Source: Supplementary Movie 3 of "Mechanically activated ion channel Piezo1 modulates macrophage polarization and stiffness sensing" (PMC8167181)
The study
The authors use mouse bone marrow-derived macrophages to ask whether Piezo1, a mechanically activated cation channel that passes calcium, has a role in how macrophages respond to soluble signals and to the stiffness of their surroundings.

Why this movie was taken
It examines calcium after long exposure to stimuli. Cells carry Salsa6f, a cytosolic probe of tdTomato fused to the calcium sensor GCaMP6f (brighter when calcium rises). They sat on fibronectin-coated glass-bottom dishes and were treated overnight before imaging. Three panels, left to right: medium only (Unstim.), IFNγ/LPS (inflammatory stimulus), IL4/IL13 (wound-healing cytokines). TIRF microscopy, which shows only a thin layer next to the dish; acquired at 100 frames per second. Each pixel was divided by its mean intensity (F/F0), so colour shows change relative to the mean, apparently dark for lower and pale for higher (no colour key given), not cell brightness. The printed clock runs from 0 to about 9 s. Scale bar 20 µm.

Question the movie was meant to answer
What calcium activity, if any, is seen near the membrane at this fast time scale, and how do the three conditions compare?

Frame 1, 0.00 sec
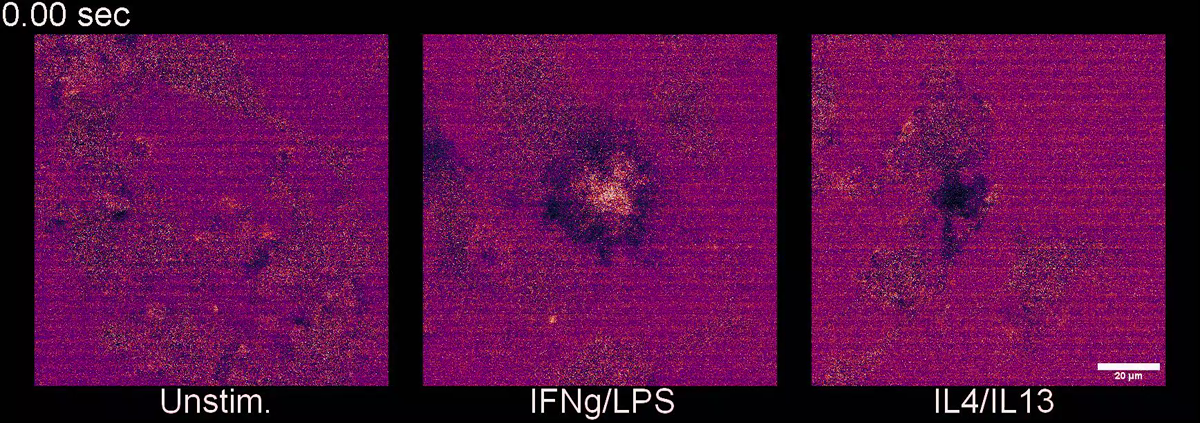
These are mouse macrophages spread on fibronectin, filmed after a night in medium alone, IFNγ/LPS or IL4/IL13, so the movie probes the settled state rather than the first response to a stimulus. A macrophage keeps its cytosolic calcium low by pumping it out of the cell and into the ER. Opening plasma membrane channels, including stretch-activated Piezo1, or ER release channels lets calcium in briefly, and Salsa6f's GCaMP6f brightens. TIRF restricts the view to the cytosol just above the adherent membrane, where local entry should show first.

At time zero, the speckled patches are probably cell footprints, where photon noise exceeds that of the empty dish. In IFNγ/LPS, one macrophage has a central zone above its own mean, ringed by periphery below it. In IL4/IL13, one cell has a compact region well below its mean, so it must be brighter at other times. The unstimulated cells show only small scattered patches, above and below the mean.

The pale centre could be locally raised calcium, or the ventral membrane lying closer to the glass than it does on average; one frame cannot separate these. Because every pixel is scaled to its own mean, the panels cannot be compared for resting calcium.

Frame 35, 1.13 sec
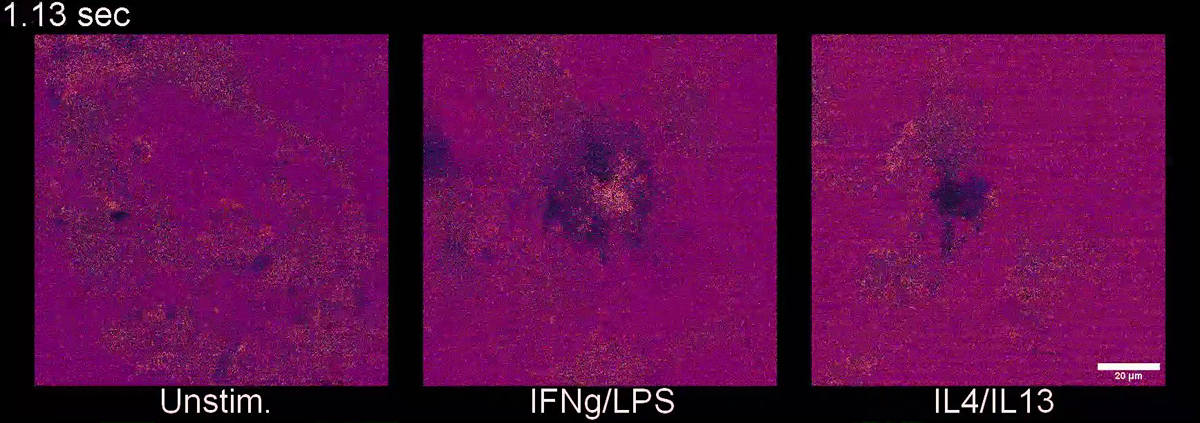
The IFNγ/LPS macrophage's central signal is not steady, and its second rise comes from the same place as the first. It stays high for about the first 0.2 s, falls below its mean by 0.4 s and stays low until about 0.85 s, then returns by 1.0 s within about 2 µm of the original focus, but clearly weaker. The surrounding periphery stays below its own mean, so the change is confined to part of the cell. A brief calcium rise cleared by pumps and diffusion, then a weaker one from the same entry or ER release site, would fit: GCaMP6f itself relaxes in tens of milliseconds in vitro (PMC5138832), so it can follow a fall of about 0.2 s. The ventral membrane lifting and settling again could do the same, and neither Piezo1 nor ER release can be singled out. Image grain softens across all panels between about 0.5 and 0.8 s, so the depth of the drop is uncertain.

In IL4/IL13, the compact low region persists throughout, so its brighter period must come later. Unstimulated cells keep their small patches in place, as slow shifts in adhesion might leave, with no clear local flashes.

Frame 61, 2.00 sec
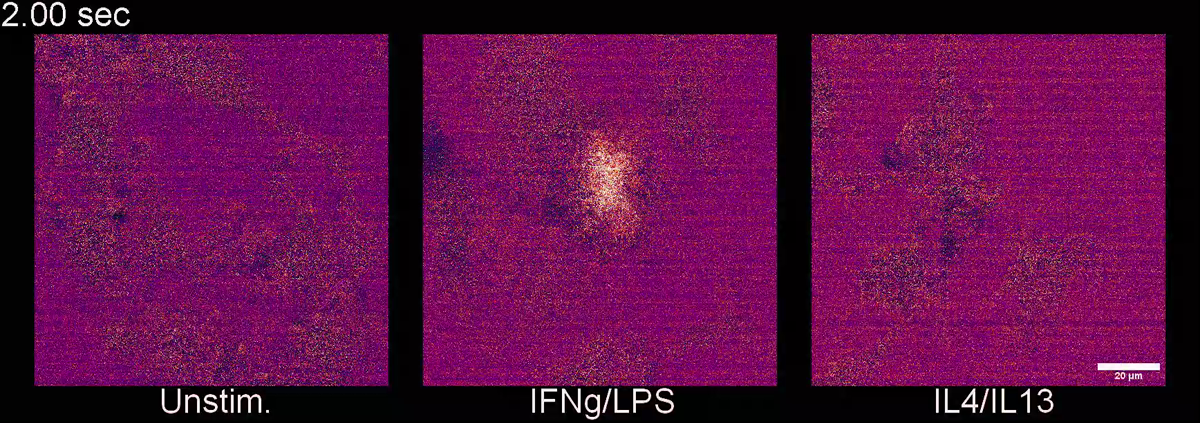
The IFNγ/LPS macrophage builds a stronger, broader signal near its adherent membrane, probably a calcium rise. It grows in two steps: the central patch, smallest near 1.3 s, enlarges modestly until about 1.6 s, then climbs steeply from about 1.7 s to roughly 17 by 30 µm by 2.00 s, as its strongest point shifts about 10 µm into a zone that had been well below its mean. The steep step takes about 0.3 s, whereas GCaMP6f's own rise is near 10 ms in vitro (PMC5138832), so the cell rather than the sensor probably sets the pace: entry or ER release recruits further sites faster than the pumps can clear it. Spreading ventral contact remains possible. Sharper grain at 2.00 s exaggerates the last step. Most of the low periphery also recovers, but more gradually and from earlier on, so that part may be a separate, slower process.

In IL4/IL13, the compact low region largely recovers toward its mean between 1.26 and 1.70 s, without a comparable peak, while a small neighbouring spot falls below its own mean. Unstimulated cells still show no clear transient.

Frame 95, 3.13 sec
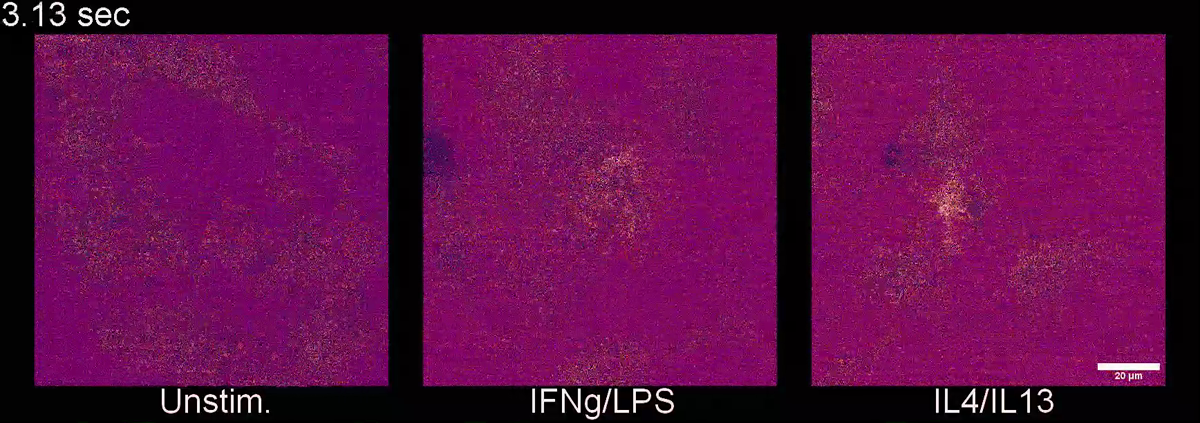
The IFNγ/LPS macrophage fires again before clearing its signal, while a macrophage in IL4/IL13 begins one of its own. The IFNγ/LPS patch loses strength until about 2.35 s, most sharply at the end into which it had just spread, then rebounds there from 2.5 s, peaking near 2.6 s over about 19 by 30 µm. Two peaks 0.6 s apart suggest a second pulse of entry or release rather than one held-open pathway. It dims from about 2.7 s to a faint remnant by 3.0 s, fading across its whole area without travelling, as expected if entry or release stops and the pumps regain control. A second cell at the edge of this field stays below its mean, so the signal is not shared.

In IL4/IL13, the central region is still below its mean at 2.60 s but above it by about 2.75 s. It peaks near 3.0 s over roughly 12 by 15 µm and is already fading by 3.13 s. This rapid onset and early decay fit local calcium entry or release better than slow settling of the membrane. An adjacent spot remains low, however; calcium should diffuse those few micrometres quickly, so membrane height or a cell boundary may also contribute.

Unstimulated cells show no clear transient.

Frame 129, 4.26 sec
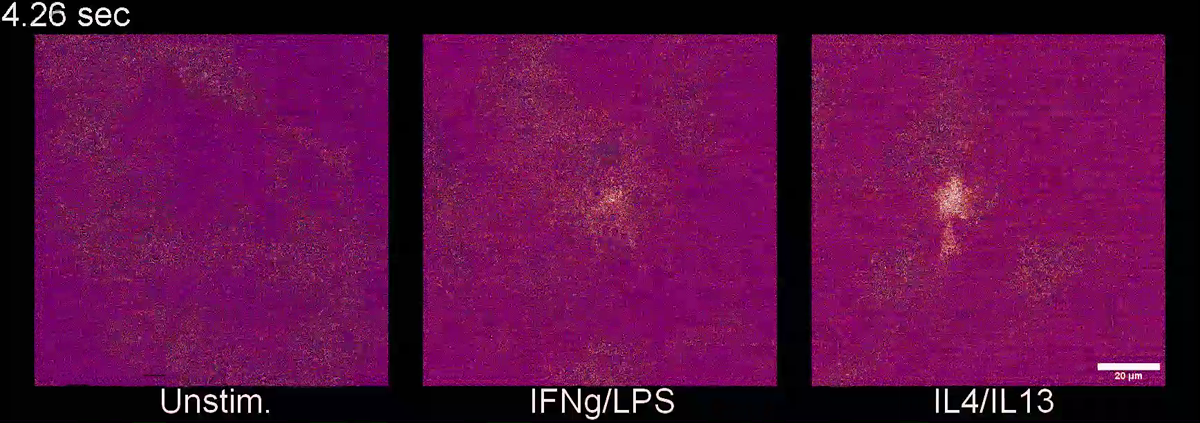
The IL4/IL13 macrophage ends one signal and fires a second, stronger one from nearly the same region, which makes repeated local calcium events the likeliest reading. Its central region dims by 3.33 s and is below its mean by about 3.5 s; the smaller zone below it relaxes to about its mean by 3.6 s. That lower zone brightens again by 3.93 s, and within 0.1 s the centre jumps to a compact spot about 7 to 10 µm wide, broader by 4.26 s. The onset matches GCaMP6f kinetics and is too abrupt for gradual membrane settling, though fast ruffling remains possible. Near-simultaneous firing of two zones suggests a shared trigger or a rapidly relayed one; the channel is unknown.

The IFNγ/LPS macrophage loses its remnant, and its centre falls below its mean by 3.40 s. A neighbouring zone flashes, peaking near 3.6 s and gone by 3.8 s, and a separate small focus appears by 4.1 s within about 2 µm of the patch present at 0 and 1.0 s, which points to a favoured entry or release site. Shifting ventral contact could still contribute. The cell at this field's edge, low until now, steps up close to its mean between about 3.8 and 4.0 s.

Unstimulated cells still show no clear transient.

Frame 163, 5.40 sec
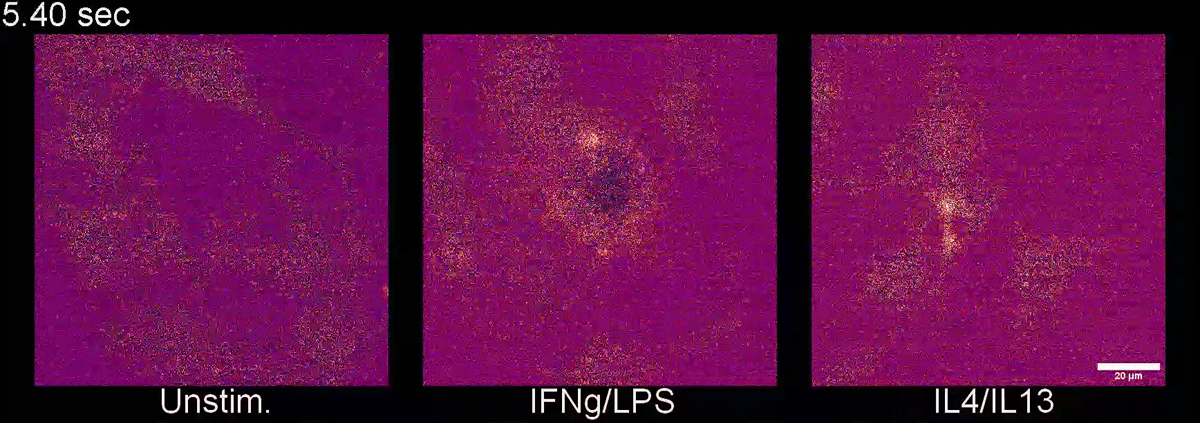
The IFNγ/LPS macrophage raises another broad signal, then loses it from the centre outward. The focus seen at 4.26 s weakens by 4.5 s as a diffuse rise builds, reaching about 35 µm across by 4.8 s. A small site toward the margin flashes for about 0.2 s, peaking near 4.8 s, within about 2 µm of the zone that flashed near 3.6 s, and a spot about 4 µm away brightens by 5.40 s, which suggests repeated local entry or ER release at a favoured region. The centre dips to its mean near 5.0 s, partly recovers, then falls well below it between 5.2 and 5.4 s while the rim stays raised. The low centre need not mean unusually low calcium: earlier peaks raised its mean, so resting calcium would read low. The rim, by contrast, has climbed slowly since the start. The ventral membrane lifting at the centre would also produce such a ring.

The IL4/IL13 macrophage completes its second event, peaking near 4.45 s and declining over roughly 0.7 s to two small foci. This fast rise and slower decay supports a calcium transient.

Unstimulated footprints show no local transient, but as a whole they have drifted from slightly below to slightly above their mean. Quiet cells in the other fields drift equally, so a shared optical or reporter effect is likelier than a cytokine response.

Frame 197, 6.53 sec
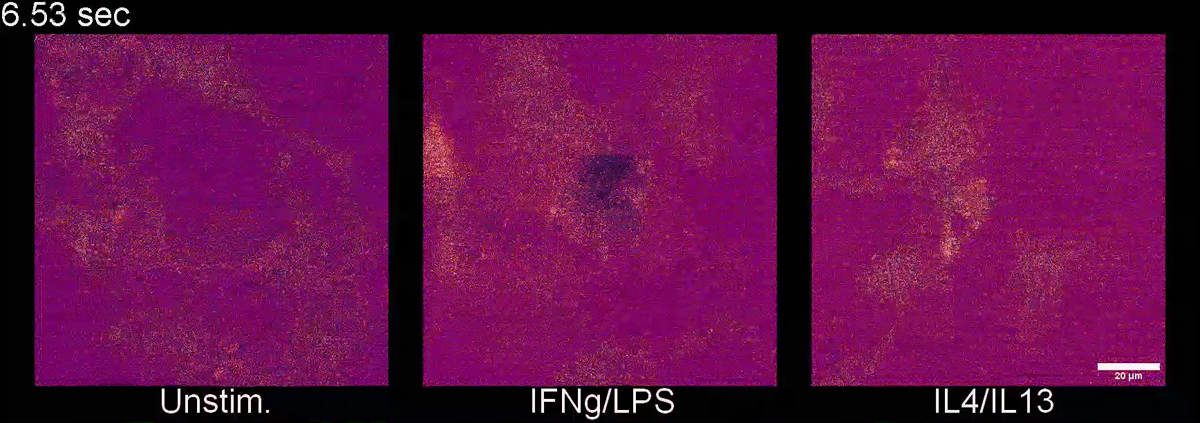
A second site in the IFNγ/LPS field, probably a neighbouring macrophage cut off by the field edge, now fires. It is quiet at 6.00 s, has a compact focus by 6.13 s, is strongest between about 6.2 and 6.33 s and by 6.53 s has spread to over 20 µm along the edge while its focus weakens. A fast local onset followed by dilution outward fits calcium entering or released at one site and diffusing through the cytosol. The central macrophage does not brighten with it, so the activity is not synchronised.

That central macrophage loses its marginal bright spot by about 5.8 s, though one side of its rim stays raised. Its centre recovers part of the way toward its mean near 5.8 s, then sinks again and stays low to 6.5 s. Return to resting calcium explains the low level; the zone's changing outline suggests ventral membrane movement too.

The IL4/IL13 macrophage brightens again, now mainly in a side lobe a few micrometres from its earlier focus, peaking near 5.9 s and lasting until about 6.2 s before breaking into weaker foci. Activity is therefore not tied to one site. The adjacent spot that had stayed low at about 3 s is now above its mean.

Unstimulated cells still show no clear transient, only the continuing slow rise of their whole footprints.

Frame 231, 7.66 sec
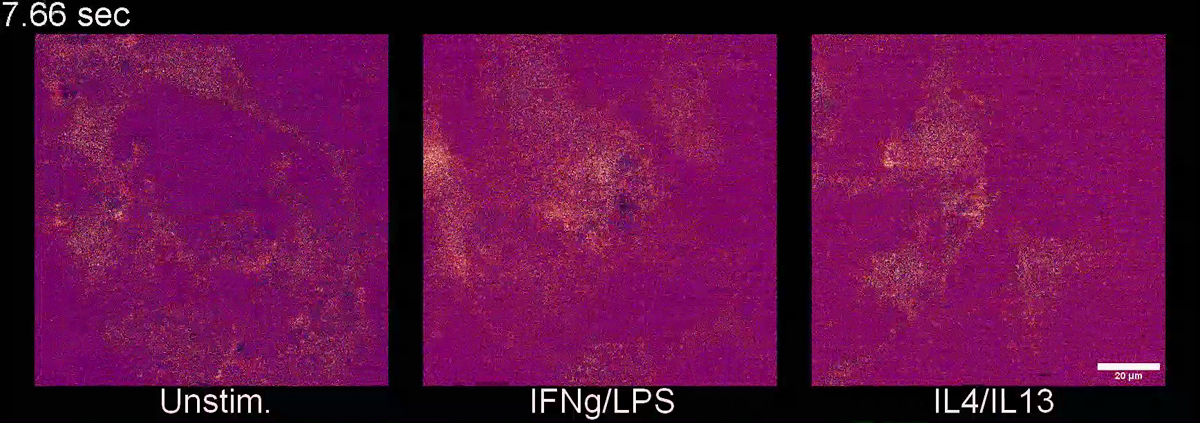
The central IFNγ/LPS macrophage fires repeatedly from a clear point source. A small focus appears by 6.6 to 6.7 s inside the zone that had been low, dips, then surges to its strongest near 7.0 s, about 7 µm wide, and halves within about 0.15 s as the signal spreads over roughly 20 µm. The same spot, within about 2 µm, fires again at 7.5 to 7.6 s at about half the height. Fast local onset, outward dilution and return to one place suggest calcium entering or being released at a fixed site, such as a channel cluster or ER contact, then diffusing through the cytosol. Yet spots a few micrometres away stay at or below their mean. Diffusing calcium should have reached them, so the ventral membrane has probably lifted there, or another cell borders them.

The edge macrophage stays raised throughout, so its activity is more sustained than a brief flash.

The IL4/IL13 macrophage brightens modestly, peaking near 7.1 s, then retains weak foci.

Unstimulated cells keep rising slowly across their footprints and develop small, lasting low spots beside raised ones, more like shifting membrane or organelles than calcium transients.

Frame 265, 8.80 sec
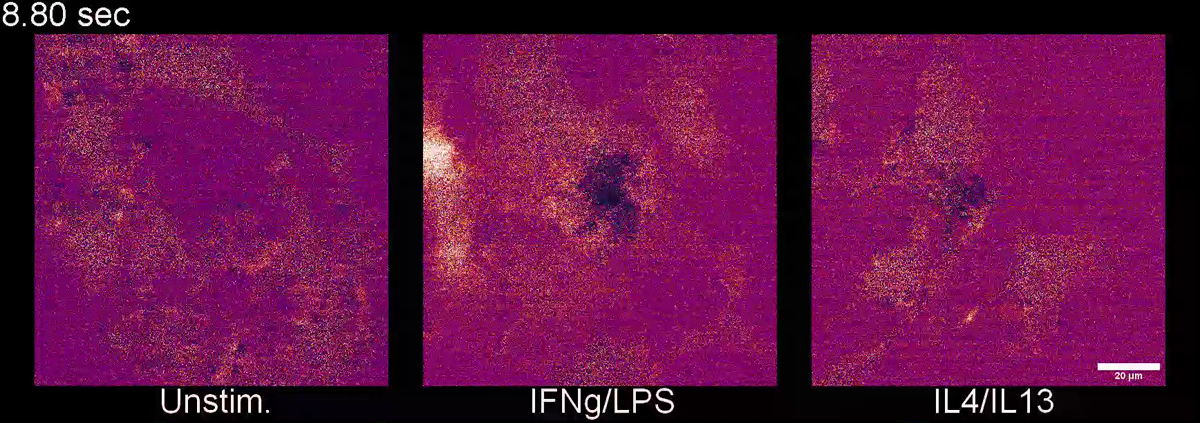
The edge macrophage in IFNγ/LPS drives its signal up again, while the central macrophage falls back to a low state after one more event. At the edge, the signal dips slightly until about 7.85 s, then climbs in steps until about 8.55 s to a focus 11 to 12 µm wide, with a raised band along the cell. This focus lies several micrometres along the edge from the one at 6.2 s, so a neighbouring part of the cell now leads. The slow climb fits entry or ER release outpacing clearance, or closely spaced events adding up. From about 8.55 s the focus sits at the top of the display range, so its true peak is hidden. Opposite changes in two cells of one field argue against focus or illumination drift.

The central macrophage re-fires from the point source used at 7.0 and 7.5 s, raised from about 7.8 to 8.4 s and strongest near 8.0 s. Its low zone then grows to about 17 by 26 µm inside a faintly raised rim. Return to resting calcium probably contributes, with ventral membrane lifting also possible.

The IL4/IL13 macrophage loses its central foci by about 8.1 to 8.2 s and its centre drops well below its mean by 8.4 s.

Unstimulated footprints now sit above their mean, but again show no clear transient. Piezo1's part is untested here.

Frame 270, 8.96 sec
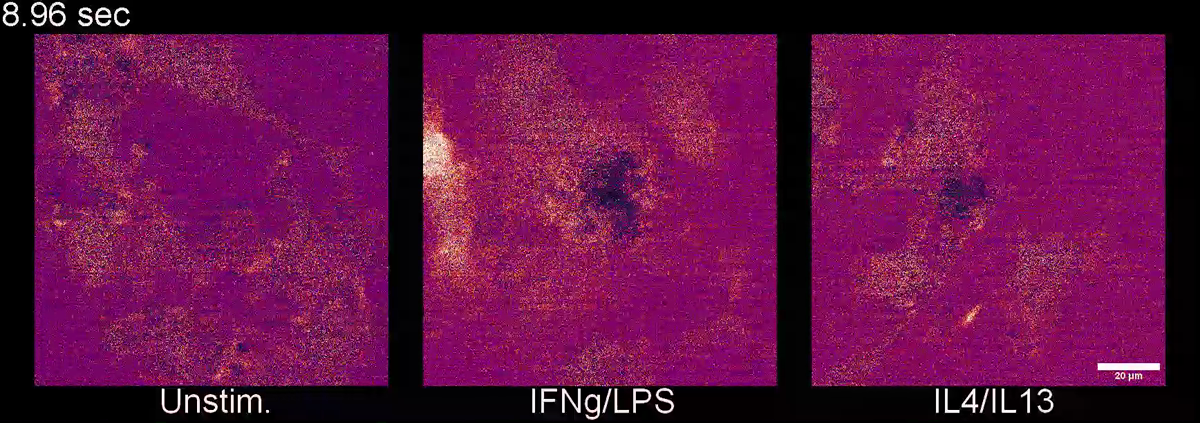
The edge macrophage in IFNγ/LPS still holds its high calcium signal as the movie ends. Between 8.80 and 8.96 s its focus keeps its size and sits near the top of the display range, while the band along the cell wavers without a clear fall. Entry or ER release there probably still balances the pumps, so this is a plateau of about 0.4 s rather than a brief flash, and its decay lies beyond the movie. A small drop at the focus could be hidden by the display limit.

The central IFNγ/LPS macrophage and the IL4/IL13 macrophage both keep their low centres without a new event, which fits resting calcium after earlier peaks, with ventral lifting still possible.

Elsewhere in IL4/IL13, a small bright spot strengthens and lengthens into a narrow streak, with a bright core about 4 µm long and fainter ends reaching 7 to 9 µm. Its narrow shape, with no spread into surrounding cytoplasm, could mean a thin process pressing on the glass or calcium confined within one.

Unstimulated cells do not visibly change in this last interval, so they end without a clear transient; only their whole footprints have risen slowly over the roughly 9 s.

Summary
Macrophages hold cytosolic calcium low by pumping it out of the cell and into the ER. Brief entry or release raises it near the adherent membrane, and Salsa6f's GCaMP6f brightens. After overnight IFNγ/LPS, one central macrophage signals repeatedly: its centre is high at 0 s, low from 0.4 to 0.85 s, briefly raised at 1.0 s, then peaks broadly at 2.0 and 2.6 s and clears by 3.0 s. Small sites flash at 3.6, 4.3 and 4.8 s, with a diffuse rise between 4.6 and 5.2 s; the centre then falls, and a point source fires at 6.7, 7.0, 7.5 and about 8.0 s. A probable neighbour at the field edge steps up near 4.0 s, fires at about 6.2 s, stays raised, and climbs to a plateau from 8.55 s that has not cleared by the end. In IL4/IL13, one macrophage peaks at 3.0, 4.45 and 5.9 s, brightens modestly near 7.1 s, then drops below its mean. Unstimulated cells show no local transient, only small patches and a slow rise of whole footprints that quiet cells in all three fields share. Fast local onset, spread and slower decay fit calcium transients cleared by pumps and diffusion, although ventral membrane movement probably contributes in places.

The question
The movie answers partly. Local, recurring activity near the membrane is visible in both cytokine conditions, with a similar number of local rises. In IFNγ/LPS they are broader and involve probably two macrophages; in IL4/IL13 they are mainly in one cell. Unstimulated cells show none in 9 s, although events half as strong on the display as typical IFNγ/LPS ones would have stood out. Both cytokine states therefore look more active than rest, but from one field each, and a companion movie marks occasional events in unstimulated cells over minutes. Scaling each pixel to its own mean hides resting calcium, and the mean is shown in a different tone in each panel, so peak heights should not be compared between them. The clock advances by one thirtieth of a second per frame although acquisition was at 100 per second; if every acquired frame is shown, true durations are about three times shorter. Nothing here identifies Piezo1, and calcium is not cleanly separated from membrane height.

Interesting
First, neighbouring IFNγ/LPS macrophages fire out of step: the edge cell is on its plateau at 8.55–8.96 s while the central one is low. This suggests cell-autonomous triggers rather than a shared signal. I am moderately sure; larger fields with cross-correlation between many cells would test it.

Second, signals start at compact foci and return to them: in the central IFNγ/LPS macrophage one site is used at 0, 1.0 and 4.3 s, another at 3.6 and 4.8 s, and a third at 7.0, 7.5 and 8.0 s, each within about 2 µm. These could be channel clusters or ER contact sites. In human neural stem cells, Piezo1 knockdown strongly reduced TIRF calcium flickers (PMC6685976), so Piezo1 is a candidate, but the broad rises here may need ER release as well. I am fairly sure of the local onset and reuse, but unsure of the source. Removing external calcium, depleting ER stores or deleting Piezo1, with tagged Piezo1 imaged alongside, would separate them.

Third, the central IFNγ/LPS macrophage develops a sharp low centre inside a raised rim (5.40 and 8.96 s). The centre could be resting calcium after high peaks, or the ventral membrane lifting, while the rim climbs slowly through the whole movie, more than quiet cells do. My confidence in any cause is low; the ratio of GCaMP6f to tdTomato, or interference reflection imaging, would tell them apart.

